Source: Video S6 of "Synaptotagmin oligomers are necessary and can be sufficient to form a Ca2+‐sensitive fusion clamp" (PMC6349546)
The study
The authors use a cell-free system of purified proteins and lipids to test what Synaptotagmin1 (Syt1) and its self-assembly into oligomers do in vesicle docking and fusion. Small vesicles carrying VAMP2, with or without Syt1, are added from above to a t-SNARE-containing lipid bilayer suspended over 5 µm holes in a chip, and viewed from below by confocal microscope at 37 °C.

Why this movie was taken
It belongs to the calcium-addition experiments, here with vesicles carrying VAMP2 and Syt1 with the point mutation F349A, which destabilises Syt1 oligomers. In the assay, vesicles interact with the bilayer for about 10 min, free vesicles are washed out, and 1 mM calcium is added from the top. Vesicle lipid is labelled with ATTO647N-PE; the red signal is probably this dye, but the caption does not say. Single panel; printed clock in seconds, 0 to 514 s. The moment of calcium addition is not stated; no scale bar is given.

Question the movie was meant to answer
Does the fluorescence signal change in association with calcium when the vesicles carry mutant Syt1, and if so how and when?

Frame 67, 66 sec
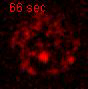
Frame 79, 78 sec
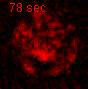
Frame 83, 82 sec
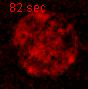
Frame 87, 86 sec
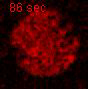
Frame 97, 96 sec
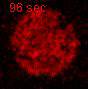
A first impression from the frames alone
The membrane gains far more signal than the visible vesicle focus contained. Frames: the hole more than doubles in signal between about 77 and 92 s; the notes estimate that the focus held only about a tenth of the gain. Inference: the focus cannot be the only source unless its dye was strongly self-quenched. Candidates are fusion of many dim vesicles forming the fixed weak pattern, dequenching, labelled membrane arriving from outside the focal plane, or a non-vesicle signal such as a calcium-sensitive dye. The response may therefore be a collective event in a population that cannot be resolved here.

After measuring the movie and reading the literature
Membrane glow exceeds what the bright spot held
In this one hole, when the artificial membrane suddenly lights up, presumably after calcium, the light gained is about six to eleven times what the one bright vesicle spot contained, so the spot cannot be the only source unless its dye was very strongly quenched; where the rest comes from was not tested.

The cause of the glow could not be tested here: there is no calcium marker, dequenching measurement, z-stack or raw data. What can be tested is the count of light.

Small vesicles carrying a far-red lipid dye sit on a membrane stretched over a 5 um hole. When one fuses, its lipid should spread into the membrane, so light gained should match light lost, unless the dye was quenched or came from elsewhere.

The first reader's count holds in this one hole. The hole rises 2.2-fold, mostly over frames 78-88, while the area outside does not change. The bright spot holds 5-9% of that gain, or 9-15% with a usual display gamma. It is clipped, but fitting its unclipped flanks gives only 17.5%. By frame 79 the surroundings had gained almost twice the spot's corrected content while the spot had not dimmed.

The explanation is only partly supported. Lipid mixing from many dim objects fits the erasure of the frozen background pattern. But all light visible before is less than half of the light after, so visible vesicles cannot pay by redistribution alone. The dye must also brighten two- to three-fold, or some was hidden below the black level or out of focus.

Several results speak against a simple version. The gain is smallest where the hole was bright before (-0.67). Half-rise goes from frame 78 near the spot to 85 at 25-35 px, but is 82 beyond that, so there is no clean wave. The two single-vesicle fusion movies show no lasting glow, which speaks for a collective or outside source but against strong dequenching with the dye retained. The paper's numbers predict about one clamped mutant vesicle per hole. A diffusion model favours a small source at the spot plus a larger distributed one, weakly.

The one wild-type calcium movie has a similar excess, but its glow fades in about 3 s while this one persists. So the excess is not peculiar to the mutant, and the persistence was seen once.

The paper already shows the glow: Fig. 2B turns one spot into a red hole for both vesicle types. Fig. 3B reports only counts, and the text says kinetics are lacking. The nearest opened paper, the lab's 2020 follow-up, reports docked vesicles fusing together on calcium. What is left as new is the budget itself: a real, unquantified mismatch with ordinary explanations, useful mainly as a caution that spot counts and whole-hole light may not measure the same population.

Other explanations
1. Labelled membrane or dye from out of plane, the rim or the substrate: about 28%. For: total rises 2.2x; persists for 400 s; the paper notes vesicles stuck at hole edges; ring at >35 px has half-rise at frame 82, earlier than 85 at 25-35 px. Against: earliest rise is around the focus.
2. Focus alone, strongly self-quenched: about 10%. Needs 6-11x dequenching. For: half-rise 78 at 5-10 px, 81 at 10-20, 83 at 20-25, 85 at 25-35; Fig. 2B draws one spot becoming a full glow; a point source explains most variance. Against: half-rise is earlier again beyond 35 px, arrival-distance correlation only 0.34, far gain already clear at frame 79, no lasting gain in S1/S4.
3. Shift of focus or membrane height on calcium addition: about 8%. Against: outline fixed, gradual local start, mottle erased. No z-data to exclude it.
4. Display or compression artefact making the whole step: about 2% (background flat, no duplicates).
5. Calcium-sensitive dye: under 2%; none in this paper's Methods; Calcium Green C24 is from the 2020 follow-up.
Clock caveat: the point-source fit gives about 0.35 um2/s at 1 s per frame, six-fold below the paper's 2.2, but 2.35 if frames were 147 ms. A mislabelled or subsampled clock is possible, not shown.

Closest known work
Nearest opened: PMC7220375 (passages), same lab and assay; calcium makes docked vesicles fuse together, spot ROI falls and annular ROI rises. Differs: complexin present, tau about 110 ms, no total-signal budget in the passages read. PMC4499801 and PMC8071798 (passages): pore-spanning membranes; transient brightening and dequenching/FRET on lipid mixing; an area budget for an intermediate. Differs: other dyes, single vesicles. PMC11685451 (passages): same assay with Syt7; no budget in passages. Not opened, abstracts only: PMC4200421 (dequenching without fusion in vacuole SNARE system), PMC9986866 (probe self-quenching). Left as new: only the numbers of the budget in this movie.

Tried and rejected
Whole-field brightness step: rejected. Clipping of the focus closing the budget: rejected, corrected share 17.5%. Gamma closing it: rejected, 9-15% uncorrected, 17.5% corrected. Redistribution of all visible pre-event signal: insufficient by 2.2x. Duplicate or spliced frames: none found. A clean outward wave from the focus: not supported, half-rise is earlier again beyond 35 px and correlation is 0.34. Single point source: somewhat worse than point plus distributed, not excluded. Two scripts returned no output, replaced by checks. Fig. 2B judged by eye only. No ATTO647N-PE dequenching factor found.

